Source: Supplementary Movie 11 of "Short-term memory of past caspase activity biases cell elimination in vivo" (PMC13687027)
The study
The authors film the Drosophila pupal notum, the single-layer epithelium of the back of the thorax, in living pupae during metamorphosis, when many cells die and are extruded. They ask what decides whether a cell that activates effector caspases dies or survives.

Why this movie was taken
Reactive oxygen species (ROS) can be produced downstream of caspases, so the authors filmed a ROS reporter in the developing tissue without optogenetic stimulation. Left: E-cad::mKate, cell outlines (grey). Middle: GstD-GFP, a transcriptional reporter of ROS (grey). Right: merge, E-cad green, GstD-GFP magenta. The genotype table lists E-cad::GFP instead; the frame label says mKate. Frames are local z-projections; filming starts at about 16 h after pupal formation. The printed clock runs from 00:00 to 16:00 (hr:min) over 193 frames, about 5 min apart. Anterior is presumably left, as in the other notum movies. The scale bar length is not given in the text available.

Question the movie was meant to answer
Where in the notum is the ROS reporter seen, and does its level or pattern change over time?

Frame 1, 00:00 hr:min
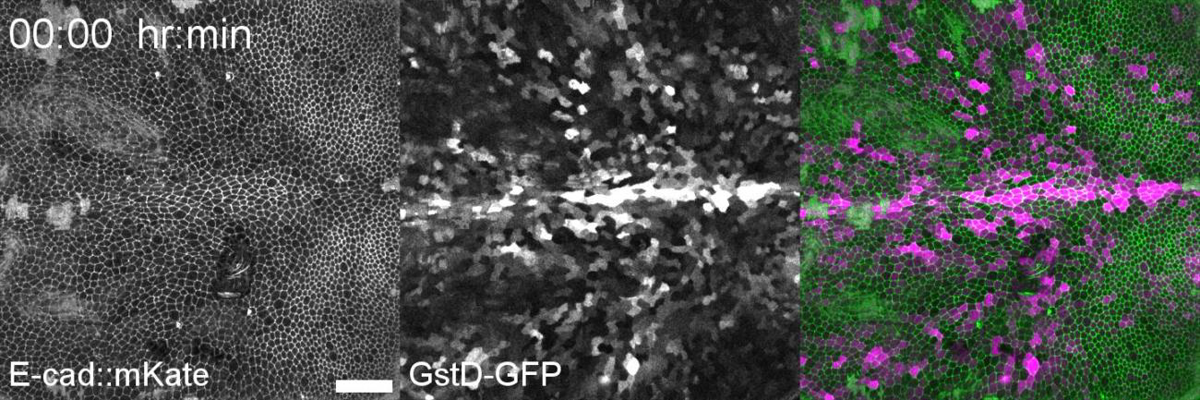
The pupal notum is a single-layer epithelium whose cells are joined by E-cadherin belts, so E-cad::mKate outlines each cell near its apex. The left and right halves come from separate imaginal discs that fused earlier at the midline. In the hours filmed here, cells are known to divide, rearrange and, in many cases, activate effector caspases and be extruded, with high extrusion rates at the midline and posteriorly (PMC9233712). ROS can arise downstream of caspases, and oxidants induce GstD-GFP through the Nrf2 homologue CncC, but ER stress can induce it without CncC, through Xrp1 (PMC8514241). Because GFP must be made and then persists, the reporter gives a stress history over hours rather than instantaneous ROS.

At the start the epithelium is a continuous sheet wherever outlines can be read, and its reporter is already strongly patterned; in one oval patch beside the midline the outlines are lost but the GstD-GFP mosaic continues, so that patch is probably missed or covered rather than a hole. Midline cells form a narrow band of very high GstD-GFP, almost unbroken in the posterior half and patchier anteriorly. Laterally, bright single cells and small clusters border dim neighbours with sharp edges at cell boundaries, so the response is set cell by cell. Clusters of similar level may be sisters that inherited GFP. High midline expression could reflect caspase-linked ROS, but also stress left from fusion or regional GstD regulation; no caspase reporter is present to decide.

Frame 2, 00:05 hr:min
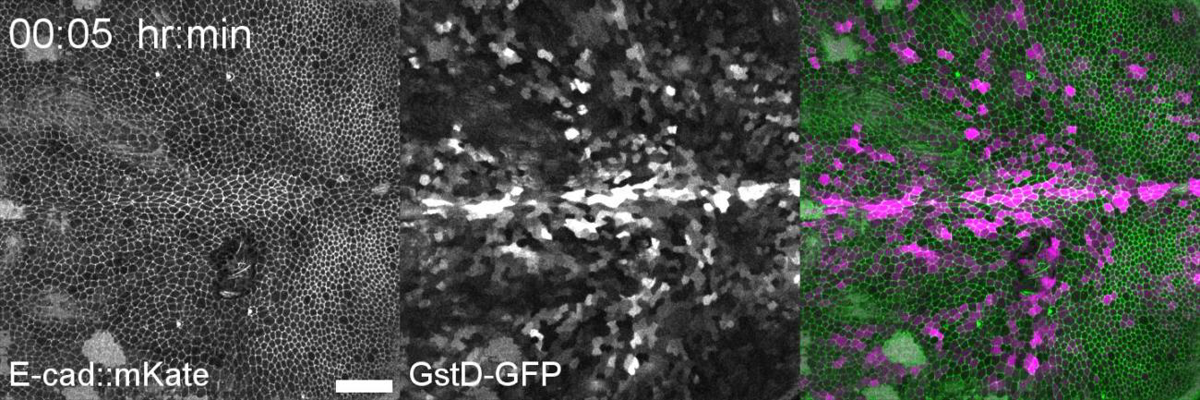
The epithelium stays essentially unchanged over these five minutes: the junctional network remains continuous, I see no clear extrusion, and the lateral mosaic keeps the same bright and dim cells. That stability fits a reporter whose GFP accumulates and decays over hours.

The apparent exception is the anterior midline, where GstD-GFP now fills a thicker, brighter band. A rise this large across many cells at once is too fast for new transcription, translation and GFP maturation. The diffuse E-cad patches that lay over this stretch have mostly gone, uncovering intact cell outlines, and another patch now covers lateral cells, so the local projection probably sampled a different depth. These midline cells were therefore probably already high in reporter, and the anterior patchiness I described at 00:00 was partly a projection effect. High GstD-GFP thus runs along most of the visible midline, with a gap between its anterior and posterior parts, which strengthens the case for a midline-wide redox history without identifying its cause.

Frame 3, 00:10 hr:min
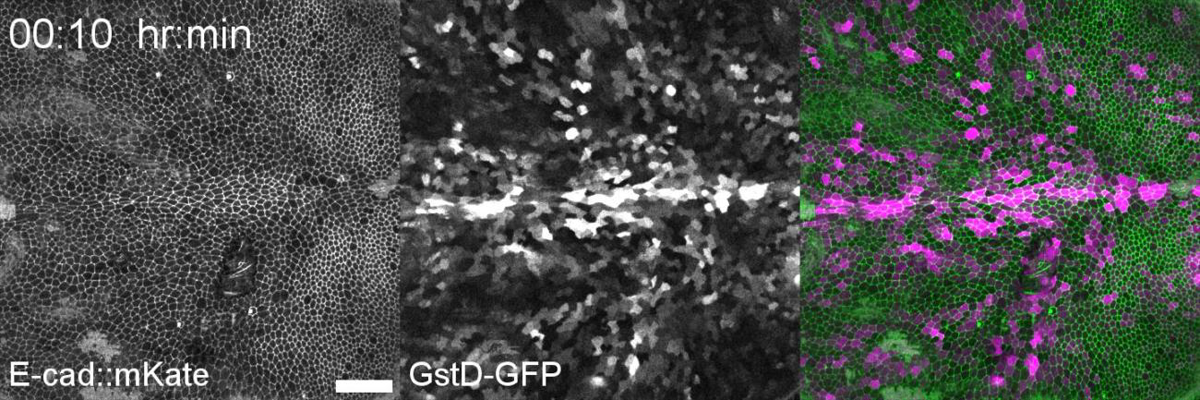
The epithelium is already proliferating while its reporter pattern stays fixed. Scattered cells are rounded, enlarged and E-cad-poor at 00:05, as expected for mitosis, and by 00:10 at least two of them, in different regions, are being replaced by smaller cells. One lies within the very bright posterior midline, and its bright patch is unchanged as it divides, so division partitions GFP without visibly changing its level. The junctional network stays closed and I see no convincing extrusion. The lateral mosaic is also retained, and the anterior midline stays bright now that its cells are in view, which supports the earlier reading that these cells were already loaded with reporter rather than switching it on.

The one apparent loss is at the posterior end of the midline, where the bright band now stops short. A diffuse E-cad patch has spread over exactly those cells, so this is probably projection depth again. GFP would not normally disappear from a group of cells in five minutes unless they were lost, and no gap or rosette marks such an exit.

Where outlines are clear, anterior midline cells are narrow and drawn out along the anterior–posterior axis, unlike their rounder lateral neighbours. High GstD-GFP thus coincides with a mechanically or developmentally distinct strip, though which factor drives it remains open.

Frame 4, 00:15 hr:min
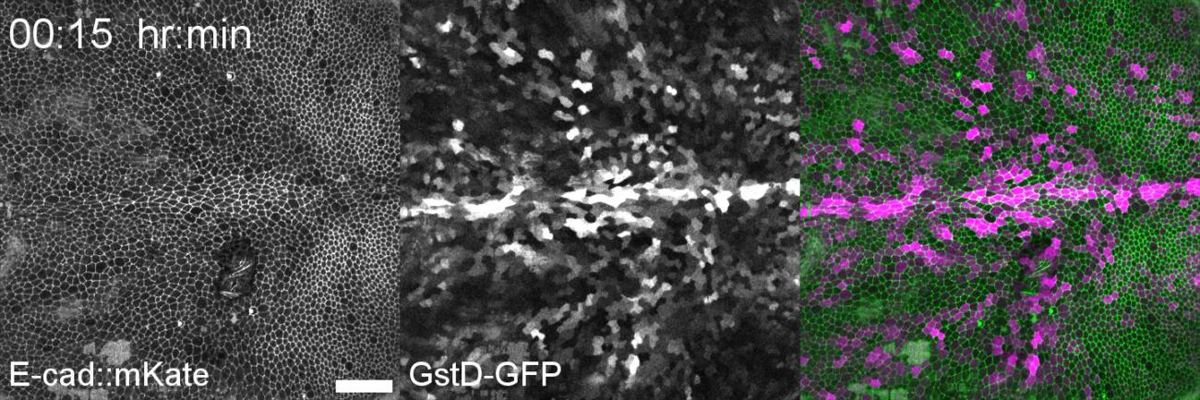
The epithelium holds steady again, and the posterior midline cells prove never to have lost their reporter. The diffuse E-cad patch over them has mostly gone, and the very bright GstD-GFP band once more reaches the posterior edge of the field. Cells could not lose and remake that much GFP within ten minutes, so this return supports the projection-depth explanation. The anterior end behaves the same way, with strong signal now visible where a similar patch lay.

The break between the anterior and posterior stretches has stayed in place, and cell outlines are visible there, so those midline cells are probably truly low in reporter. The midline's redox history therefore seems high overall but not uniform, perhaps because single cells or small groups differ in stress or in GstD regulation. Laterally, the same bright cells keep their dim neighbours, and I see no clear extrusion. Nothing yet shows the reporter level changing over time.

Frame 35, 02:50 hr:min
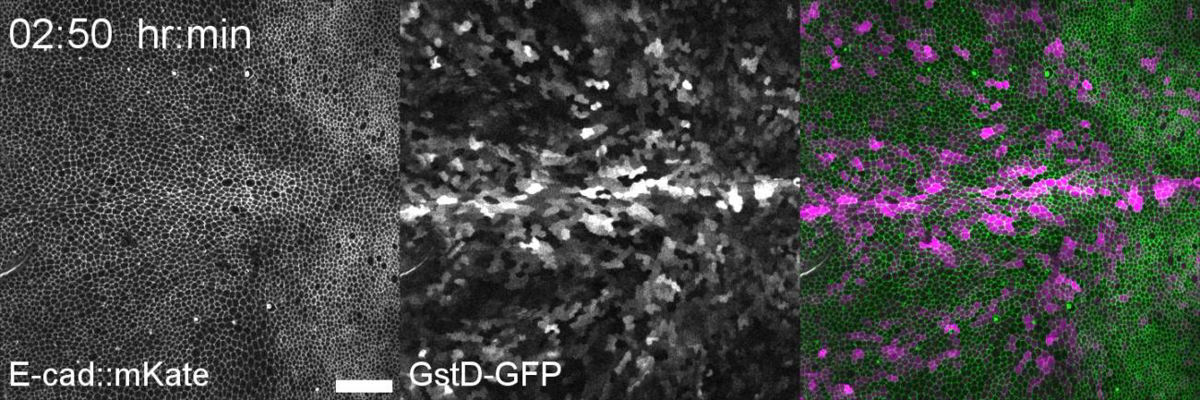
The epithelium has passed through a burst of proliferation. Across most of the notum, mean apical area has fallen by about a third since 00:15, from division of the rounded cells seen throughout; apical constriction alone would not multiply the outlines. The posterior domain, whose cells were already small, has barely changed. The network remains closed, and normal outlines now fill the oval patch that could not be read at the start. Meanwhile the whole sheet, bristle precursors included, has shifted posteriorly by about two to three cell widths, though some of this could be movement of the animal.

The redox pattern survives this reshuffling. Many lateral bright cells or groups are still recognisable, often now as patches of small cells at similar levels, which supports the earlier guess that sisters share inherited GFP. The brightest lateral areas have lost roughly a tenth of their signal, perhaps because GFP is decaying faster than it is made; division alone splits GFP without lowering its concentration, and a depth or bleaching contribution is possible.

The midline remains the strongest GstD-GFP domain, but its band is thinner and more broken, with small low-reporter cells set among bright ones, probably brought there by rearrangement. Loss of bright cells by extrusion could contribute, but I cannot follow one leaving. The reporter is thus spatially persistent, with modest local decline and no tissue-wide rise.

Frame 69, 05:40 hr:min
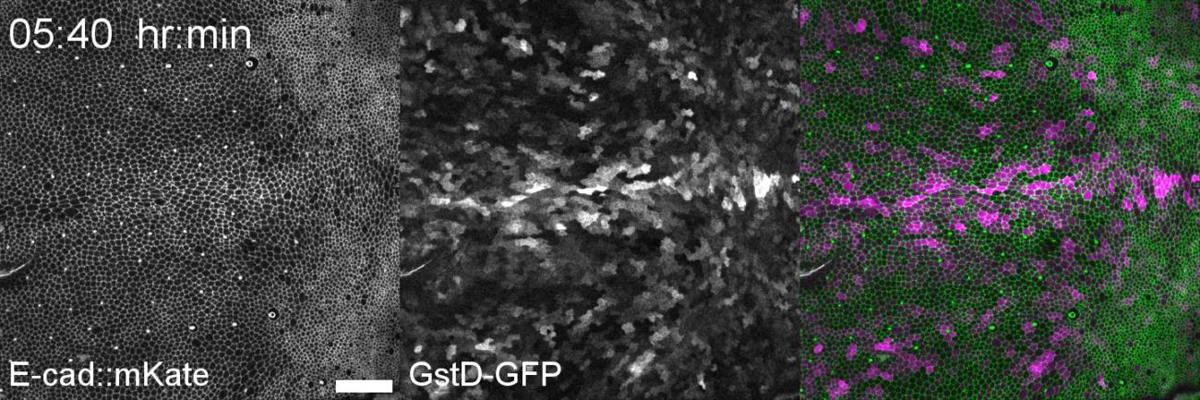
The notum's redox reporter is now clearly fading while its layout persists. This is the steepest decline so far and it falls mainly on bright cells: following the tissue, the brightest lateral areas lost about a fifth of their signal since 02:50, and so did the midline, whereas lateral tissue as a whole lost only about a tenth. Inherited GFP is probably decaying as GstD transcription drops. Bleaching or depth could contribute, and the very bright cells were too bright for the display earlier, so their true loss is probably larger. The midline is still the most strongly marked strip, but anterior to the break its continuous bright band has become a mosaic of intermediate cells. A cluster near the posterior edge stays very bright, although the posterior midline has also faded on average. Extrusion of bright cells may add to the loss, but I cannot trace one leaving. Hazy bright spots without cell outlines have begun to appear beside the anterior midline, probably from another depth.

Meanwhile the epithelium is differentiating and the posteriorward shift has stopped. Regularly spaced E-cad-rich points have appeared across it, probably bristle-lineage cells with small apices. Two roughly symmetrical lateral rings, already visible as E-cad-rich points at the start, are probably dorsocentral macrochaetes. None coincides with an obvious reporter rise. The posterior domain's cells remain small and E-cad-rich, in sharper contrast with those anterior to them.

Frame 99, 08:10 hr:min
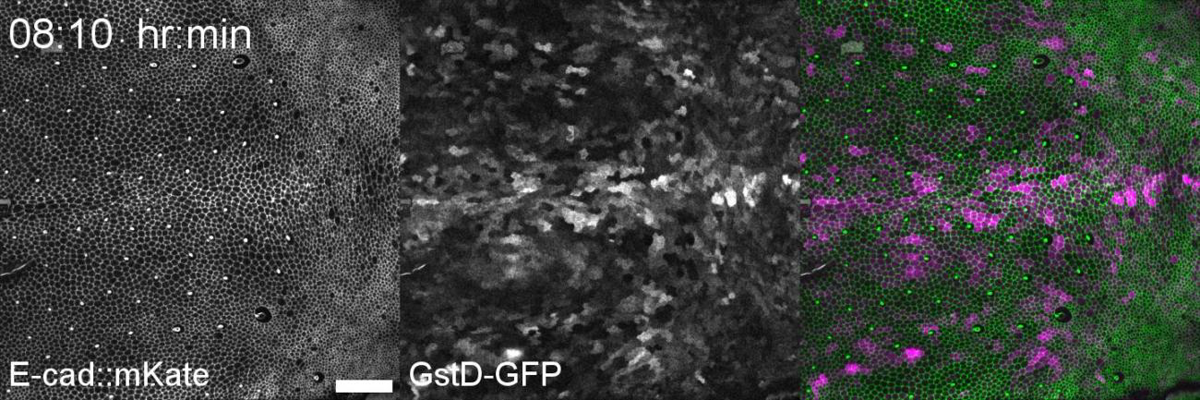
The fall in the epithelium's redox reporter has largely levelled off. The midline has lost only a few percent since 05:40, and lateral tissue has stopped fading and risen slightly. The field is duller at 08:10 than just before and after, so the apparent disappearance of thin bright midline cells is partly a flicker: many are visible again minutes later. Continued GFP synthesis now probably comes close to balancing turnover, which also argues against steady bleaching as the main cause of the earlier decline. The midline remains a broken mosaic of bright and intermediate cells. Selective extrusion could still remove some, but I cannot follow one out.

The sheet has begun to move anteriorly, reversing its earlier shift, and carries the bristle rings and the very bright posterior midline cells, now in separate clusters. Flow is therefore redistributing cells already loaded with reporter rather than starting a new ROS response.

The hazy glows are moving objects. One beside the anterior midline shifts by several cell widths within minutes between about 06:15 and 07:30, and another in the lateral notum, probably one body, travels about seven cell widths in an hour, far faster than the tissue. They cross stable cell outlines, so they are probably motile cells beneath the epithelium, perhaps haemocytes.

Bristle organs keep maturing: the lateral rings have enlarged and the small E-cad-rich apices form clearer rows. Small, round reporter-poor spots stand out among brighter cells, and some may be bristle-lineage cells.

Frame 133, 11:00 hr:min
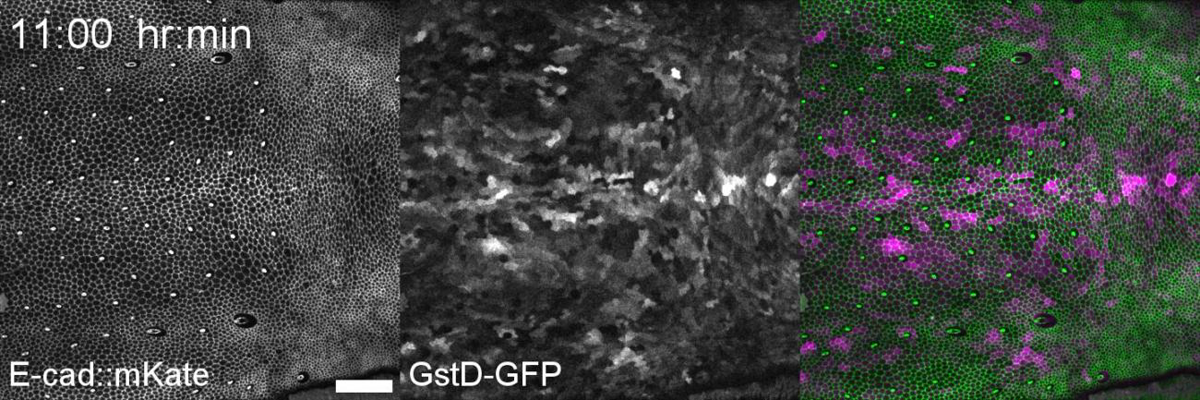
The notum is losing cells at its midline, and at least one of them is bright for GstD-GFP. From about 10:10 a bright midline cell shrinks its apex, its E-cad outline closes to a bright vertex at about 11:00 while neighbours meet over it, and its reporter spot shrinks with it. This is how extrusion looks; midline extrusions are known to last about 30 min and mostly to need caspases (PMC9233712), though no caspase reporter shows that here. High reporter level therefore does not guarantee survival. One case cannot show that bright cells die more often.

The wider pattern is being carried along rather than rewritten. The bristle rings have moved further anteriorly, and what is probably the same isolated bright lateral cell has moved with them, still bright. The posterior midline clusters also travel anteriorly as coherent, sharp-edged groups; their brightness flickers between neighbouring frames, so I would not read a new ROS response there. The midline remains a broken mosaic, often drawn into short anterior–posterior rows beside reporter-poor cells. It loses only a few percent more, while lateral tissue rises slightly, so contrast falls from both sides.

A bright spot in the anterolateral notum moves and vanishes rather than fading in place, so it was probably one of the motile cells beneath. Another hazy spot is now strong closer to the anterior midline. Bristle organs keep maturing, with more clearly elongated socket-like rings.

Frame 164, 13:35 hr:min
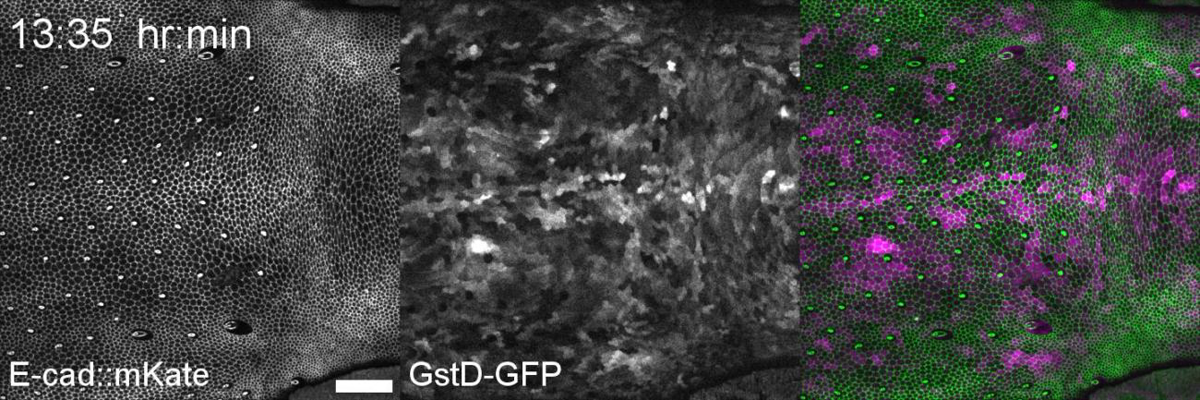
The notum's redox pattern is now nearly steady, and tissue movement changes it more than reporter turnover. The same short rows of bright midline cells persist beside reporter-poor neighbours, though several are thinner and dimmer; slow GFP turnover probably explains this. Lateral tissue remains slightly brighter than it was around 08:00.

Extrusion continues near the midline and also takes low-reporter cells. One dim cell, next to a bright one, shrinks over about 45 min, closes to an E-cad-rich vertex at about 12:20 and is replaced by its neighbours' new contacts, while the bright neighbour remains. Together with the bright cell lost earlier, this argues against reporter level alone deciding which cell leaves.

The bristle rings have moved anteriorly again and slightly apart. Behind them, the tissue's lateral edges draw inward and small, E-cad-rich cells align across the midline, suggesting that contraction or folding there is reshaping the epithelium. The posterior clusters are now more scattered, perhaps spread by this deformation.

Several round reporter-poor spots coincide with E-cad-rich apices, strengthening their identification as bristle-lineage cells, which apparently keep GstD expression low. The very bright anterolateral spot beside the midline wanders back and forth past a fixed reporter-poor cell and keeps changing shape, with a blurred rim, so it is probably a motile cell lingering beneath the epithelium, not a new epithelial ROS response.

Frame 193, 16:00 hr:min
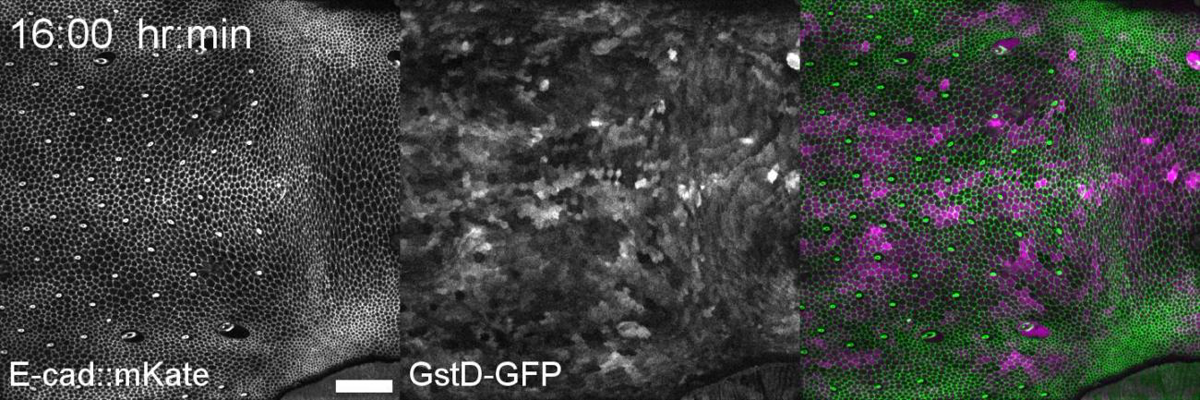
By the end, the notum's epithelial redox pattern has flattened a little further. GstD-GFP stays enriched along and beside the midline, but the brightest rows now fade toward neighbours that hold their level, with no tissue-wide rise. Slow GFP turnover in the brightest cells probably explains this. Extrusion continues: a midline cell of intermediate reporter level, set among reporter-poor neighbours, closes its apex at about 14:20.

The posterior midline clusters remain sharp-edged and in place over hours, so they are probably epithelial cells. Smaller blurred spots that appear among them in the last half hour and shift or vanish within minutes are probably further motile cells beneath. The anterolateral bright spot has faded to a diffuse group, as expected if its source left or sank.

Bristle lineages are not uniformly low. Beside the larger lateral ring, one oval cell with a very large E-cad-free apex rises about 1.6-fold from 13:35 to 16:00, most of it after 14:00, and a similar bright oval lies by the matching ring on the other side. This is one of the few clear gains in the movie, perhaps reflecting growth or metabolism of a shaft or socket cell.

Posteriorly, cells are squeezed along the anterior–posterior axis and elongated mediolaterally at a sharper boundary, consistent with folding where scutum probably meets scutellum.

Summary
The notum epithelium carries a patterned, apparently inherited record of stress signalling rather than a moment-by-moment ROS readout, because GstD-GFP must be transcribed, made and then degraded. At the start midline cells were very bright and lateral cells formed a sharp-edged mosaic. Divisions, already visible in the first minutes, cut mean apical area by about a third by 02:50 outside the posterior domain, leaving patches of similar level that suggest sisters inherit GFP. Bright cells then faded, mainly between about 01:30 and 05:30; afterwards the midline declined slowly while lateral tissue held or rose slightly. The sheet first shifted posteriorly, then from about 05:40 flowed anteriorly, carrying bristle organs and labelled cells. Bristle lineages differentiated throughout, and by 16:00 posterior cells were compressed along the anterior–posterior axis, probably by folding. Extrusion took a bright midline cell (closing about 11:00), a dim one (about 12:20) and an intermediate one (about 14:20).

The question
GstD-GFP is seen throughout the notum, but unevenly: highest along and beside the midline, and mosaic laterally. Its level does change. The brightest cells decline early, with no tissue-wide rise, and anterior to the posterior domain the midline-to-lateral ratio falls from about 2.1 to 1.55. The later part of that fall comes from both sides, since lateral tissue recovers; uniform bleaching would not do that. The midline-centred layout persists, fragmented by division and rearrangement.

Falling reporter cannot be read as falling ROS, and this movie has no caspase reporter. In the paper's Movie 1, another pupa filmed from about the same age, the caspase sensor GC3Ai shares the midline enrichment, but there the midline-to-lateral ratio rises over the hours and a strong posterior band appears. GstD-GFP does neither. The caspase sensor is driven by pnr-Gal4 and levels cannot be compared directly, but ongoing caspase activity alone is a poor explanation of the GstD pattern. The JNK reporter in Movie 10 is also midline-restricted and fades, so stress left from fusion is a fair alternative. Whether bright cells die selectively stays open: bright, intermediate and dim cells were all extruded, too few to compare rates.

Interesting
Bright bodies probably move beneath the epithelium. Hazy spots cross stable cell outlines at about 05:00–08:00, one moving about seven cell widths in an hour, and another wanders beside the anterior midline from about 11:00 to 15:30. They could be haemocytes with high GstD expression, perhaps taking up debris. I am confident of the motility, not the identity; a haemocyte marker with full z-stacks would test it.

Bristle-lineage cells diverge. Some small E-cad-rich apices sit in reporter-poor spots, yet a large cell beside a lateral ring rises about 1.6-fold after 13:35, with a similar bright cell on the other side. Redox state or GstD regulation may depend on fate. My confidence is moderate; lineage markers and a direct redox sensor such as roGFP could test it.

Neighbouring epithelial cells differ sharply, often as patches. GstD level may be inherited through division, which could give sisters similar stress tolerance. My confidence is moderate for inheritance and low for tolerance: a bright cell was extruded while a bright neighbour of a dying dim cell stayed. Tracking lineages with a caspase reporter, then altering CncC and Xrp1 in clones, would test both.

